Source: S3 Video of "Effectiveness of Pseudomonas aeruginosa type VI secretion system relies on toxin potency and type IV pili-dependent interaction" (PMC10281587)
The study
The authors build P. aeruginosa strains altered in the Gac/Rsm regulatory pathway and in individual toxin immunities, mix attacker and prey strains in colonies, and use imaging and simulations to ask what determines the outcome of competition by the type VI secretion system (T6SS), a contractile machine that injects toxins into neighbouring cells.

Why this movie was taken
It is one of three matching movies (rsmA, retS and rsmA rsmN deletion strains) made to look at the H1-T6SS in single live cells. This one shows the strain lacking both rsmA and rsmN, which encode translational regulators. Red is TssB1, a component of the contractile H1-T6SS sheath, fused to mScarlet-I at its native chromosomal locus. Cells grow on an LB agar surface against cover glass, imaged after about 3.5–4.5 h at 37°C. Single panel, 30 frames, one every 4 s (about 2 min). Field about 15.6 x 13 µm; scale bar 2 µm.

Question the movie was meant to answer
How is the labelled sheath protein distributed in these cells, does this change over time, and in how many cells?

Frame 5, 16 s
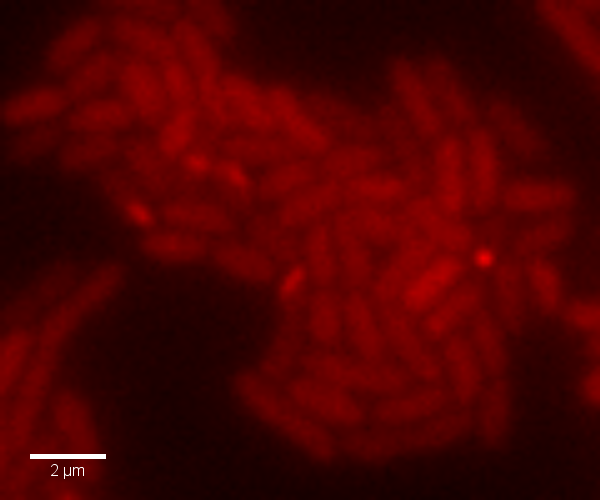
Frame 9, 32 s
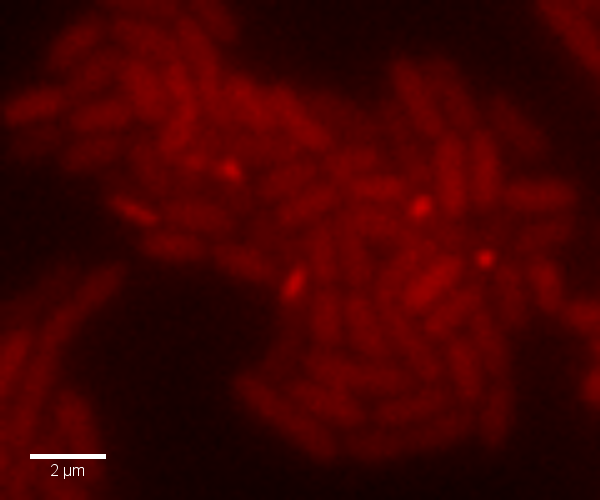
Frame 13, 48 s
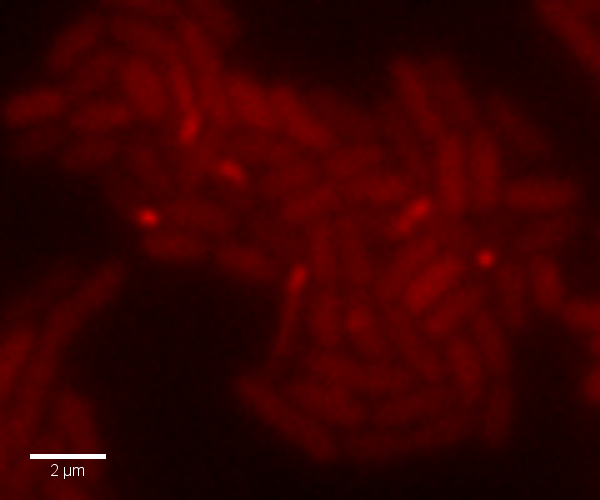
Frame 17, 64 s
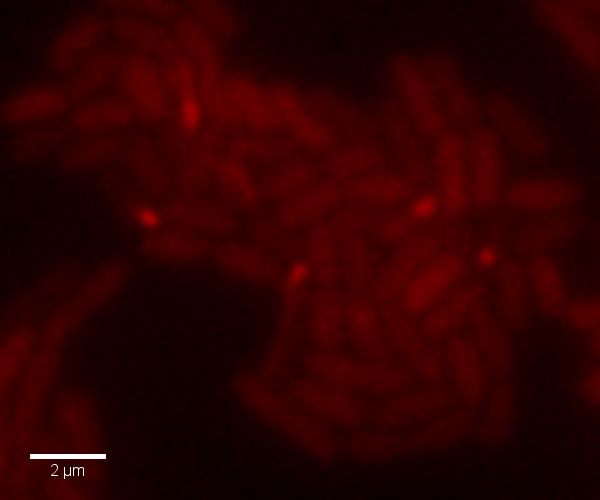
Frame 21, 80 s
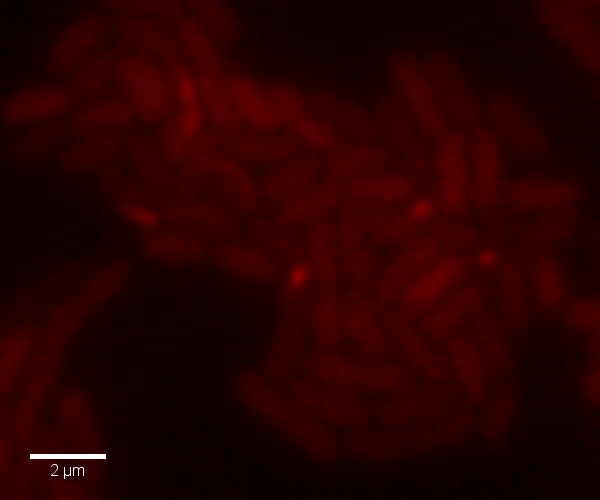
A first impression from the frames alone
One sheath visibly drains its cell's TssB1 pool and then returns it, even in a strain relieved of Rsm repression. Seen: the outer cytoplasm of the edge cell darkens as its structure grows. By the notes' bleach-allowed estimates it falls by about a third by 48–68 s and recovers by about 92 s as the structure disperses, with the whole-cell total nearly level. From about 100 s the cell beside the right-half cell fades over much of its length while its streak is bright, and the parallel rod next to it stays visible. Known: ClpV1 recycles contracted sheath. Inference: subunit supply may limit how large or how many sheaths a cell holds at once, even without RsmA and RsmN, although supply does not decide when assembly starts. If so, derepression could raise sheath size or number more than the rate of starting.

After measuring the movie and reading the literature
Building one secretion sheath drains its own cell
As these bacteria build a toxin-firing sheath, the labelled sheath protein dissolved in the rest of the same cell drops noticeably (by more than a third in the best-measured cell), and in two cells followed to the end it came fully back within about 20–25 seconds of the structure breaking up.

Two things cannot be tested here: that ClpV drives the return, and that subunit supply limits sheath size or number. What can be tested is whether a cell's dissolved TssB1 falls as its sheath grows and comes back afterwards. It does.

The raw movie loses two thirds of its light, so each frame was normalised to the field and registered. In the left edge cell a structure lengthens from about 12 s, collapses to a bright polar spot at about 44-48 s and disperses by 88-92 s. The cytoplasm at the cell's other end falls to 0.62-0.66 at 52-68 s and is back to 1.00 at 92 s, while three neighbouring spots stay at 0.94-1.10. Gain and loss agree to about 2% of the local signal. Allowing for haze, the drain is 36-47%. The right-half cell falls to about 0.7 from 96 s while the parallel rod is flat, but there gain exceeds loss, so its balance does not close.

Of eight cells followed by hand, two refill fully, two partly or briefly, one does not while its bright pole persists, and three begin too late. Starting from foci rather than from darkening, 8 of 12 in the main movie and 9 of 10 in the retS movie have a dark patch beside them, against 33 of 150 and 34 of 150 placebo points. Three of the four misses in the main movie are later foci near structures already present. The rsmA movie shows almost no drain, although an implanted 25% drain was found there 60 of 60 times. There is one movie per strain.

The wider inference is weaker. Over half of the apparent pool remains at the trough, TssC1 is unlabelled, and imaging is widefield in one plane. That assembly can start with a low pool rests on one cell.

The source paper counts cells with dynamic sheaths; Fig 1F/G, the text and the supplements searched do not show the pool. The nearest paper, Vettiger and colleagues in Vibrio cholerae, already proposes that available soluble subunits partly limit assembly speed, with length limited by space. Lin and colleagues suggest spike proteins limit number. What remains new is the measured single-cell drain and return in P. aeruginosa, a new case of known recycling.

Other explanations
1. Bleaching or global dimming: frame normalisation, flat neighbours and recovery exclude it for the left edge cell (<2%).
2. Focus, tilt or movement: total 1.00-1.05 and flat neighbours argue against it in the left edge cell (about 4%). It may add to the bottom cell (already drifting) and the right-half cell (total rises to 1.08), and is a plausible source of the 22% placebo hits, along with drains from more distant structures.
3. Widefield bias: a compact structure can be over- or under-counted relative to a diffuse pool. Can change percentages and explain an unclosed balance; cannot alone give a reversible local loss. No z-stack.
4. Display scaling: near-linear frame relation, no saturation outside the scale bar; <3%.
5. For the interpretation: sheath length set by cell size and number by scarce spike or baseplate parts, the pool being a reservoir. About 55%; favoured by the literature, not tested here.
6. Untagged TssC1 or Hcp1 limiting: about 15%; not testable here.

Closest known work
NEAREST: PMC5511345 (Vettiger 2017, V. cholerae; opened). Same: sheaths grow from soluble subunits in the cytosol and ClpV makes them available again; cells with fewer sheaths assemble faster, so speed may be partly limited by available subunits; below a threshold of sheath or tube subunits only short sheaths form. Differs: length limited by space, speed constant during assembly; no per-cell drain and refill trace in the passages read.
PMC6565705 (Lin 2019; opened): about 10^4 TssB/TssC copies per cell in three species including P. aeruginosa, up to a thousand copies per structure, most components 2-6 fold more abundant without RetS; suggests spike proteins could limit number. Bulk numbers, not single-cell exchange.
PMC6657622 (opened): P. aeruginosa TssB-GFP cycle about 144 s; spot intensity relative to the cytosolic pool, pool not followed in passages read.
PMC6745524 (opened): TssA-like proteins, not pool drain. PMC7545191 and PMC11881912 (opened): no keyword match.
LEFT AS NEW: a measured drain and return of the cytoplasmic pool in single P. aeruginosa cells. Nine searches of open abstracts, so an older supplementary trace cannot be excluded.

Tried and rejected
A check: darkest point in a ring around each focus gave 0.08-0.56 in the main movie and mixed values in retS (some failed rings printed p=0.000 on an undefined ratio and are not evidence); the ring minimum probably picked edges and low-signal pixels, which I did not check. In rsmA it listed 24 candidate tracks at a low threshold, many probably noise, so "no new assembly" there means no clear large one. A check: patch-based test, 15 of 18 dark patches near a focus gain against 24-27% of random points; it starts from darkening, so I ran a check, which starts from foci and includes placebos and an implant test. The a check control discs may include some drained areas. Bottom cell not used as clean support.

